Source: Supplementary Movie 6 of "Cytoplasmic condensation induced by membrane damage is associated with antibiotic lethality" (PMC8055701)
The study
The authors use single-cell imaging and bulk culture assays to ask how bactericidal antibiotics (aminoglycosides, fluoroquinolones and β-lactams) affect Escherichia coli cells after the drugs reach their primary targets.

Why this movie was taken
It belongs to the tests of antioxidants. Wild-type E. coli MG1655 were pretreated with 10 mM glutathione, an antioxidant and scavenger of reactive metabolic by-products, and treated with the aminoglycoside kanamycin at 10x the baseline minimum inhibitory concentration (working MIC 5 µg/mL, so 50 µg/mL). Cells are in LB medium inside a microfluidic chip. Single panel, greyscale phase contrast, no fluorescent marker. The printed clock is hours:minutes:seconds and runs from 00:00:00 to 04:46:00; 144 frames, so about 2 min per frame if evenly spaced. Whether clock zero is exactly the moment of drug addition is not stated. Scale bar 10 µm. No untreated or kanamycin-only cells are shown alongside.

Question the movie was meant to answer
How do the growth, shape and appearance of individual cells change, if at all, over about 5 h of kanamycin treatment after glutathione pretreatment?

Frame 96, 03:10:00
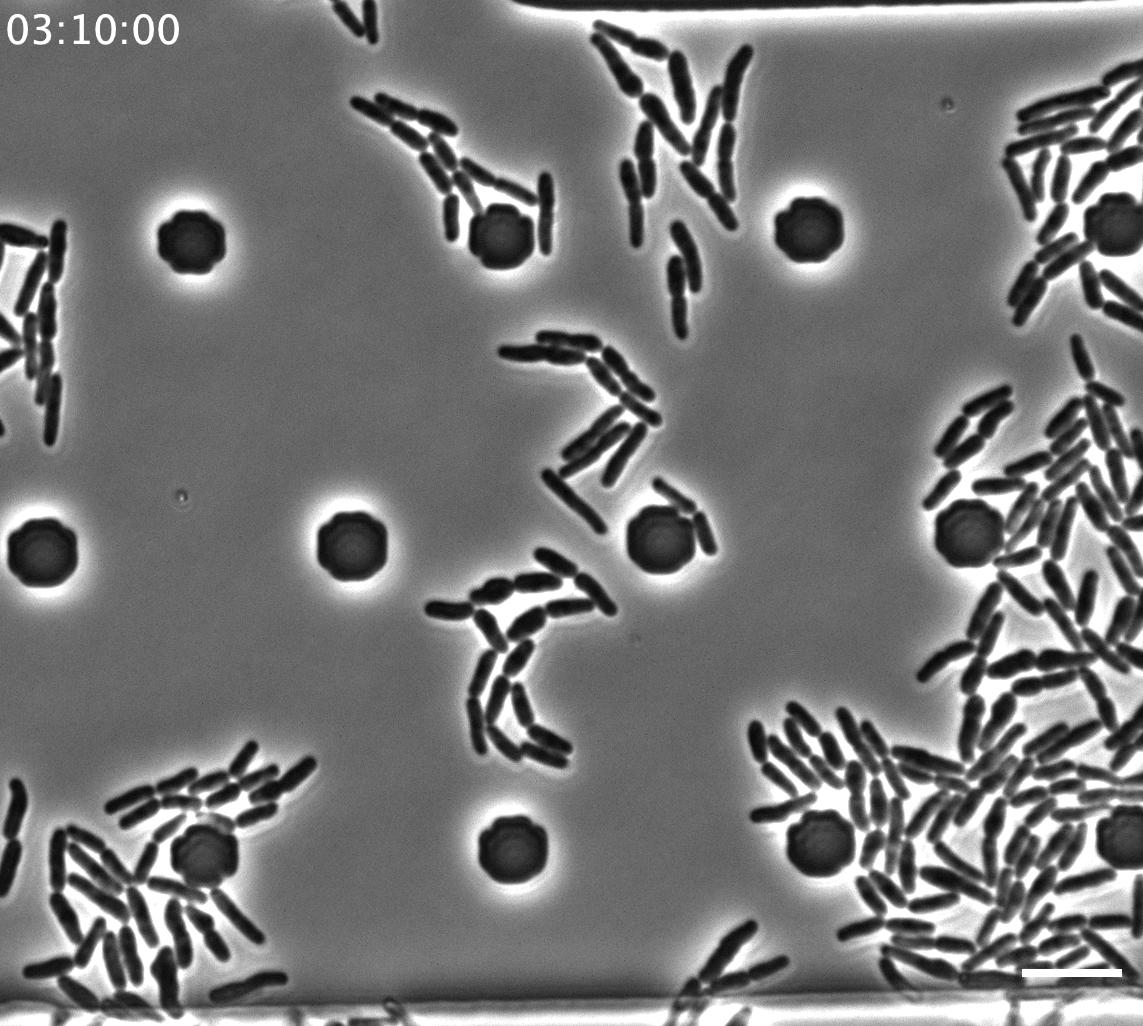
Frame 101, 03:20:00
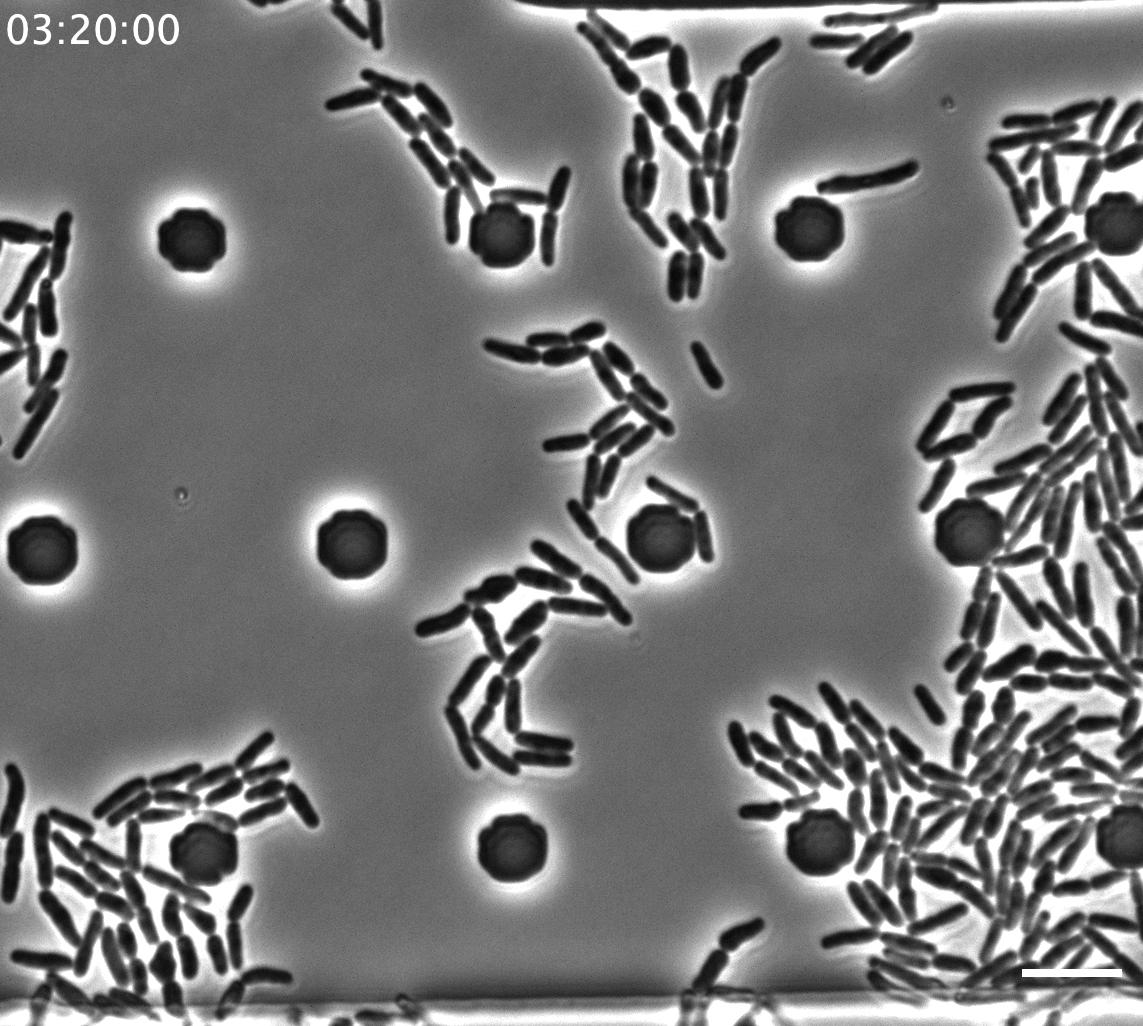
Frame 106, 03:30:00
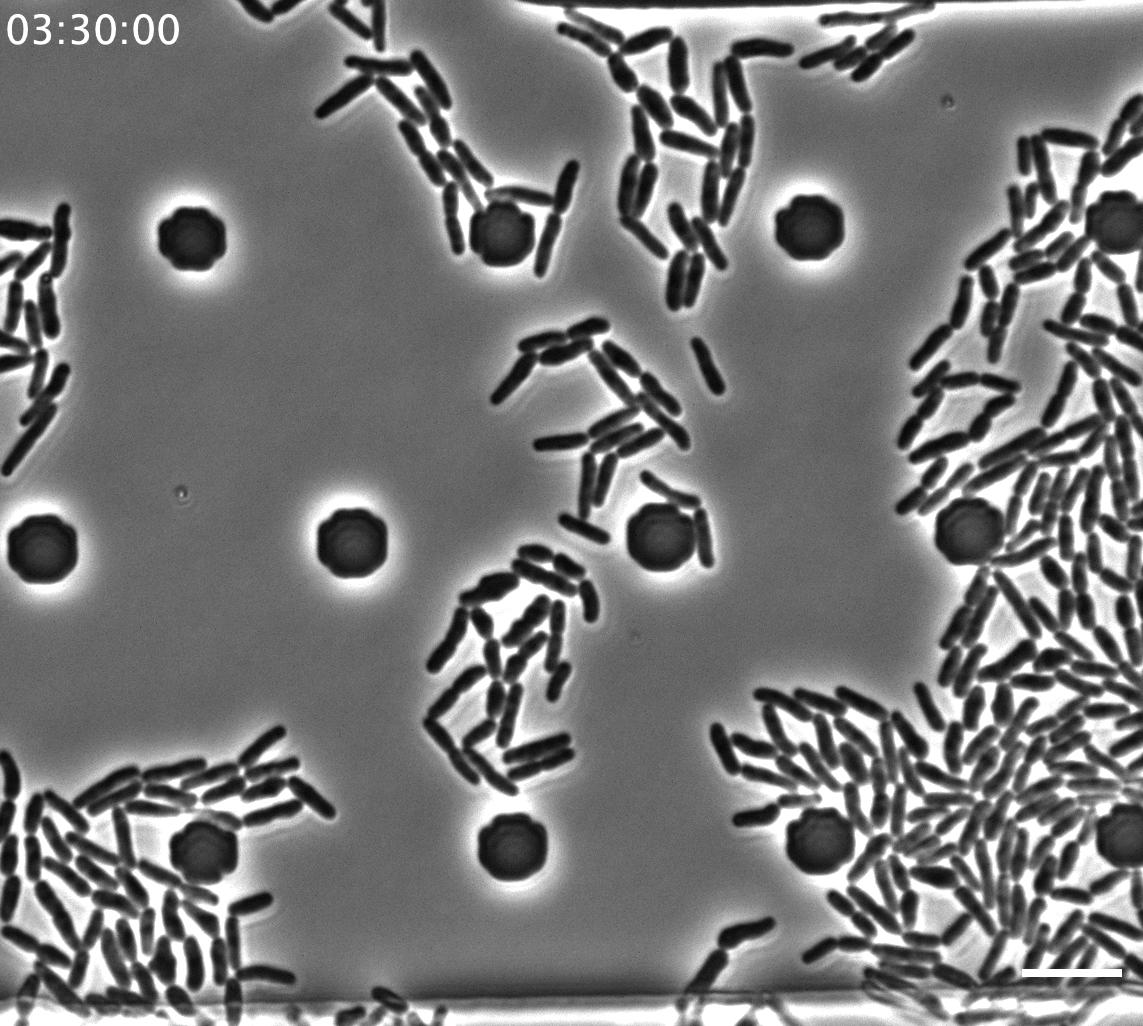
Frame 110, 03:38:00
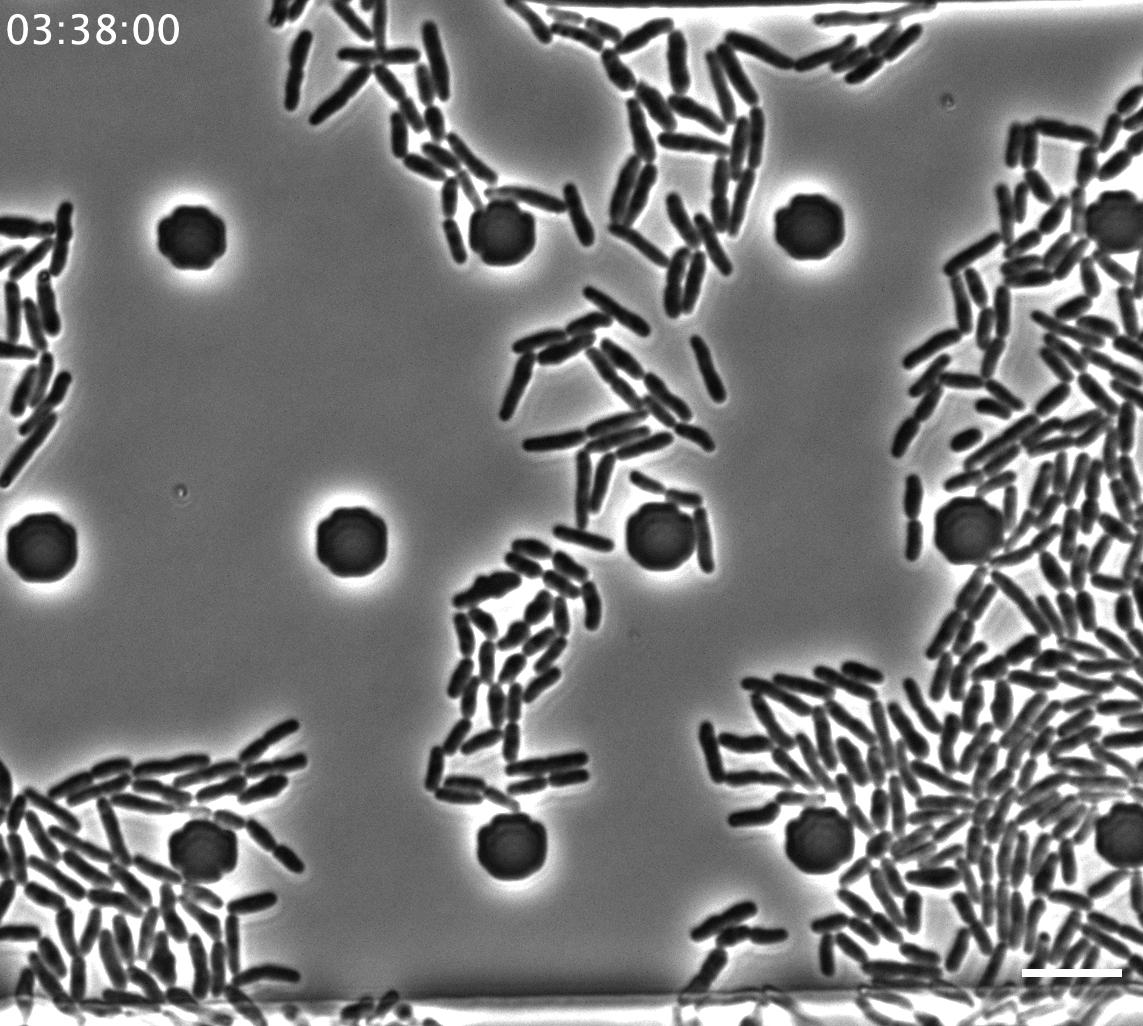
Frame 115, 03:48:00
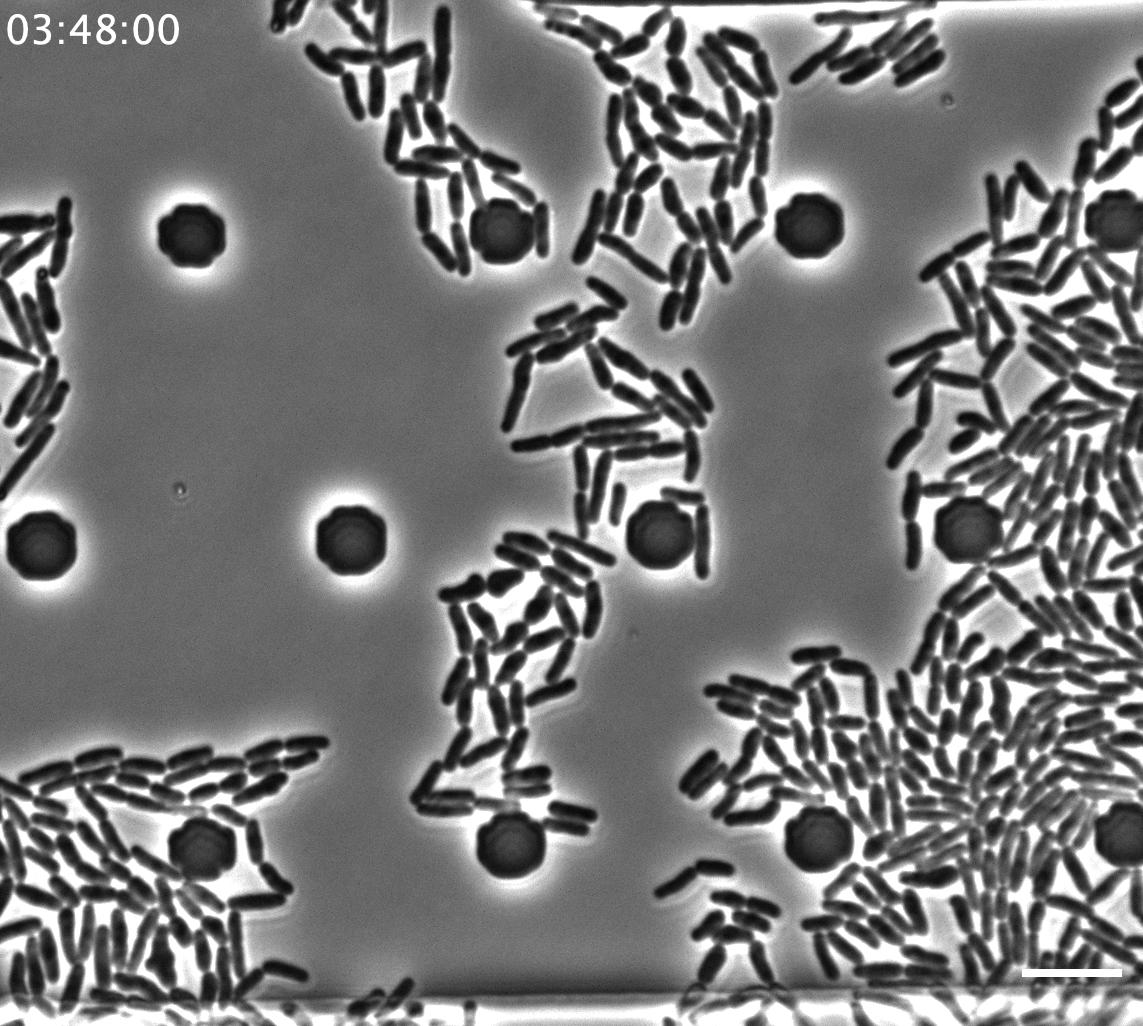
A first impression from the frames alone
A swollen cell shape is inherited through two divisions while growth stays near normal. Seen: a bulging daughter about 2 µm wide appears by 03:06, divides by 03:44 into two misshapen daughters, and the oval one divides unevenly by about 04:14 into a narrow rod and a blocky stub. Before division they elongate about as fast as neighbours. The stub then barely enlarges. Established: new wall is inserted into inherited wall, so a local width defect can outlast its cause, whereas healthy rods usually restore width over generations. Inference: a local MreB, wall-enzyme or envelope defect passes down the lineage, perhaps from mistranslated envelope proteins. A spontaneous mutation or a wall defect unrelated to drug is also possible. The uneven division may sort the defect into one daughter, freeing the other.

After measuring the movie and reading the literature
One swollen bacterial lineage persists through five divisions
In one family of bacteria growing in kanamycin after glutathione pretreatment, an abnormally wide cell was followed through five divisions while it kept growing, clearly leaving a narrower sister at three of the five; whether the drug causes this was not tested.

Drug dependence, frequency and molecular cause are untested: the paper supplies no glutathione-only or untreated growing movie and no dose series for this condition, and phase contrast shows no wall protein. What follows concerns one lineage in one movie.

E. coli normally keeps a nearly constant diameter. Here the founder's upper daughter widens from 1.65 µm at frame 49 to 1.90 µm at frame 64, while in open space. Following the wider daughter each time, width stays above 1.9 µm after 5 of 5 divisions, ending in a stub about 2.0-2.1 µm wide. The reader described only the last two. Contours are single and sharp. At frame 104 the bulge exceeds every measured neighbour at three thresholds; at frames 76 and 90 it does not do so consistently, partly because that test sampled only the cell centre.

Sorting is less tidy than it looks. The sister is clearly narrower at 3 of 5 divisions (1.99/1.60, 2.20/1.61, 2.02/1.48 µm); at the other two the gap is within measurement uncertainty. Wide cells double in 42-49 min, slightly below to slightly above other tracked cells. The stub takes about 101 min, roughly 60% of the median, but 2 of 20 tracked cells were slower and narrower. No general penalty of width on growth is established.

The simplest account of persistence is that deformed wall is handed on. Mechanically flattened E. coli likewise keep dividing and need 2-4 generations to recover (PMC4471898). What remains new is one unforced example in proliferating drug-exposed cells.

Kanamycin is a plausible cause. With glutathione its MIC rises from 5 to 40 µg/mL, so the dose is about 1.25x the shifted value. Fig. 6c shows regular cells with glutathione alone and stubbier ones with both, an uncounted impression. Relative width spread is larger in Movie 6 (1.44, 1.37) than in Movies 7 and 1 (1.22, 1.17). But Movie 4, recovering after washout, does not separate numerically (1.33-1.58), although by eye its growing cells look regular. No comparable lineage was seen in 0 of 3 other movies, all under different conditions.

A founder-specific defect remains a serious rival: a second wide branch arises in the same colony. The colony's median excess rests on few cells early (4 against 2) and is gone by frame 110, so confinement to one clone is not shown either.

Verdict: a real lineage with persistent deformation; disposal of damage by uneven division is a suggestion from one final event.

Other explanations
1. Founder-specific or heritable defect (mutation, or damage before arrival). For: both halves of one founder's colony have wide cells. Against: many descendants are narrow (1.17-1.4 µm at f82), so not fully penetrant. The founder (1.63 µm) is at the top of, not outside, the field at f40 (largest 1.66). About 0.3.
2. Glutathione or medium acidity without kanamycin. For: no glutathione-only movie. Against: Fig. 6c glutathione-only rods and early Movie 7 cells look regular. About 0.1.
3. Overlap, tilt or focus artefact. Against: single sharp contours in successive frames; bulge above neighbours at all thresholds at f104. For: early frames weakly tested. About 0.05 for the later bulge.
4. Mechanical deformation by chamber. Against: widening starts in 2-4 free cells away from posts. Roof height was not measured. About 0.1.
5. Ordinary variation in untreated cells. No untreated growing movie; Fig. 6c untreated field shows none obvious. About 0.1.

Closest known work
PMC4471898 (opened, selected passages) is nearest: E. coli flattened by compression keeps growing and dividing at near normal rate and returns to rods only over 2-4 generations. Same: deformed shape outlasts divisions while growth continues. Differs: imposed force, then recovery after release; here no imposed force is evident and drug is present throughout. Left as new: one tracked example in proliferating, kanamycin-exposed, glutathione-pretreated cells, with clearly unequal width at 3 of 5 divisions.
PMC6052060, PMC5876373, PMC5854468, PMC6504236 (abstracts only): MreB/RodZ and rod shape; background.
PMC7987974 (abstract only): aminoglycoside translation errors; plausibility only.
PMC8055701 (source, opened).

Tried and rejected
A check gave no output; code rewritten. Quantitative cross-movie width control rejected: posts, touching cells and display scaling differ, and Movie 4 did not separate from Movie 6; the Movie 4 contrast is by eye. The claim that width is confined to or consistently higher in this colony is dropped: medians equal by f110, and single objects of 1.98-2.05 µm are reported in left and right colonies, not all checked for merging. A width-growth penalty is not established: correlations -0.32, -0.18, 0.01, -0.44 with n=6, 10, 11, 20. Late Wb descendants not used: areas shrink through halo. Threshold test at f70, f76 and f96 undersampled the cells.

